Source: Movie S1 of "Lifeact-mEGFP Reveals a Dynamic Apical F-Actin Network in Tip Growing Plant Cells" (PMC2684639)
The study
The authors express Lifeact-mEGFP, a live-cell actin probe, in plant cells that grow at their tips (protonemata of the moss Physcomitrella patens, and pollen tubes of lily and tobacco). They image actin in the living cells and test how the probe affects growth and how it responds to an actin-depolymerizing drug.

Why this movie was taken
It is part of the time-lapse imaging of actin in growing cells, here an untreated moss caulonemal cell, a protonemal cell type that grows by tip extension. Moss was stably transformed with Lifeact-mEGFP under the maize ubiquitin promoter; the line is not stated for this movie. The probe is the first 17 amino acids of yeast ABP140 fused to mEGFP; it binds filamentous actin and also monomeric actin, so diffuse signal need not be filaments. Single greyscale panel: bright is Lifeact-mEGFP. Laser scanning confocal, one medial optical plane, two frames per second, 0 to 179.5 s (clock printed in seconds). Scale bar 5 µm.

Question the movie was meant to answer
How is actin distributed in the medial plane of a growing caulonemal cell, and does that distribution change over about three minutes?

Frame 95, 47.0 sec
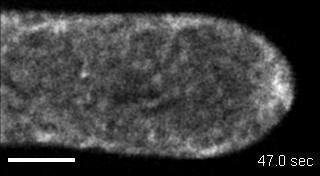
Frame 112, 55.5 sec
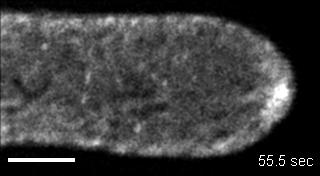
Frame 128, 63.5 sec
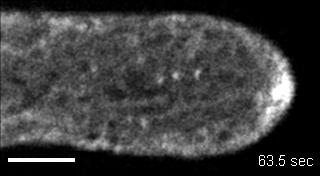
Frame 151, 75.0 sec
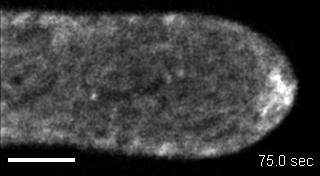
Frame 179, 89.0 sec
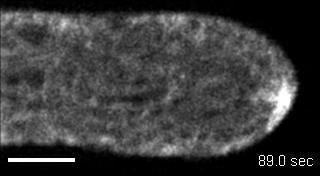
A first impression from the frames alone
The actin focus repeatedly stands off from the apical membrane with a dimmer layer in front. Seen in frames: the brightest actin is set back by about 0.5-1 µm at 46, 71.5, 117.5-118, 133 and 153.5-156 s, but lies against the membrane at 63.5, 89, 92, 128 and 158.5 s. At 133 s a compact spot sits behind a fairly uniform haze filling the apex. Strictly membrane-anchored nucleation would keep the maximum at the membrane. Established knowledge: other work places secretory vesicles, formin and myosin XI at moss tips. Inference: the focus may alternate between membrane-linked and vesicle-cluster-linked states, with actin organized around vesicles and not only by the membrane. Inward pulling, or a tilt of the cap relative to the plane, are alternatives.

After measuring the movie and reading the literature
Moss tip actin focus sits behind the edge
In one growing moss cell, the brightest patch of the actin label usually lies about 1 µm behind the visible edge of the cell tip, and how much dimmer the label is in front of it changes over seconds; why is untested, because the movie has no membrane or vesicle marker.

This movie has one actin channel, one plane and one cell. It has no membrane or vesicle marker, so what holds the focus in place cannot be tested.

I measured the label along normals to the cell outline in all 360 frames. The brightest actin is rarely at the outline: its median depth is about 1 µm. The front of the bright region retreats in 8 spells. The variation lasts seconds and edge jitter is only 0.026 µm, so it is not noise.

The reader's contrast is overstated. The focus is clipped in 234 of 360 frames. Frames called attached (63.5, 89, 92, 128 s) hold saturated plateaus about as deep as some frames called detached, and lower clipping shortens the apparent gap. Unclipped frames of similar brightness are the fair test: the peak is deeper than 0.9 µm in 18 of 18 at 41-51 s and 21 of 21 at 145-157 s, against 0 of 19 at 93-104 s. So a shift of about 0.5 µm is real, in two deep windows and one shallow one. But the centroid is 1.05-1.21 µm in every other window up to 157 s, so set-back is the usual state and the shallow window is the exception. Nor is there a gap: the front layer falls to flank level in 2 of 99 spell frames, and a distinct dip appears in 20.

I first favoured a thick cap densest at the membrane. Simulation went against it: such a cap peaks at 0.40 µm even when 1.5 µm thick, whereas a density maximum 1.2 µm inside gives 1.02 µm. Tilted or off-plane patches also fell short. The remaining reading, an inference, is a deep continuous actin mass, usually densest inside the cell, that remodels over seconds. Bending filaments near the apex in Movie S4 and Fig. 4 fit this. Inward flow was not significant in the main sector, and two discrete positions were not established. Vesicle organisation remains possible and untested.

The paper reports lateral variation of the moss focus and distance variation in tobacco; I found no moss depth measurement (figures). The nearest paper opened describes fluctuating cytoplasmic actin foci in moss. What is left is a depth time course in one cell. Unclipped volumes with membrane and vesicle markers would decide it.

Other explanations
1. Switching between membrane-linked and vesicle-linked states. For: density maximum inside the cell; a check favours an internal shell; a 1-2 µm Golgi-free apical zone is hypothesised to hold vesicles (PMC3476433). Against: no marker; two modes not established (BIC 58.2 vs 49.8 for two modes on all 126 correlated frames, 13.9 vs 16.2 against when thinned to 32, 6.4 vs 1.1 for on only 16); centroid almost constant. Probability of switching 0.10. Vesicle organisation without switching is compatible with the best explanation and untested.
2. Off-plane, tilted or wrapped membrane-attached patch. In 8 tilt/plane/patch settings and 20 offset settings none gave peak near 1.1 with front90 near 0.9 at a bright focus; the largest bright case was 0.60 and 0.42 µm (30 degree tilt, plane 2 µm off). The settings are idealised and cannot exclude other geometries. 0.12.
3. Clipping or blur alone. Explains much of the reader's contrast, not the 18/18 and 21/21 versus 0/19 unclipped contrast. 0.06.
4. Noise, edge jitter, growth lag: not supported (autocorrelation; jitter 0.026 µm; tip advance 3.8 nm/s, r=-0.13 with front90). 0.04.

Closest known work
Nearest: PMC10625565 (opened, passages): moss 'cytoplasmic actin foci' near the apex fluctuate and are 'disassembled and reassembled at a neighboring cytoplasmic region', imaged with PpRopGAP1. Same: a fluctuating focus described as cytoplasmic. Differs: linked to growth-direction change; no depth measurement in the passages read. Left as new: a depth time course in one cell.
PMC2684639 (source, opened): same cell; lateral variation in moss, distance variation in tobacco.
PMC3476433 (opened): asks whether the focal point matches a small Golgi-free apical area, hypothesised to be packed with vesicles.
PMC6258422 (opened): membrane-originated apical actin through class I formins in pollen tubes; mentions a proposal of nucleation from vesicles by a lily formin.
PMC12235423 (opened): moss actin foci and their loss with a drug. PMC6322563 (opened): ROP regulators; nothing on focus depth.
Moss myosin XI/vesicle/actin papers recalled from memory were not returned by searches: leads only, so prior reports may be missed.

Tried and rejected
My first reading, a thick cap densest at the membrane: contradicted by simulation and withdrawn. Inward flow: lag grows with depth but surrogates give p=0.12-0.40 in the main sector, 0.02-0.30 in the best of five, and a stationary synthetic control once gave a false 5 s lag. Two modes: BIC inconsistent on thinning. Censored Gaussian fit: unstable widths, support only. Off-plane, tilted and wrapped patches: insufficient. Edge jitter and growth coupling: none found. S4 and tobacco as replicates: not comparable.

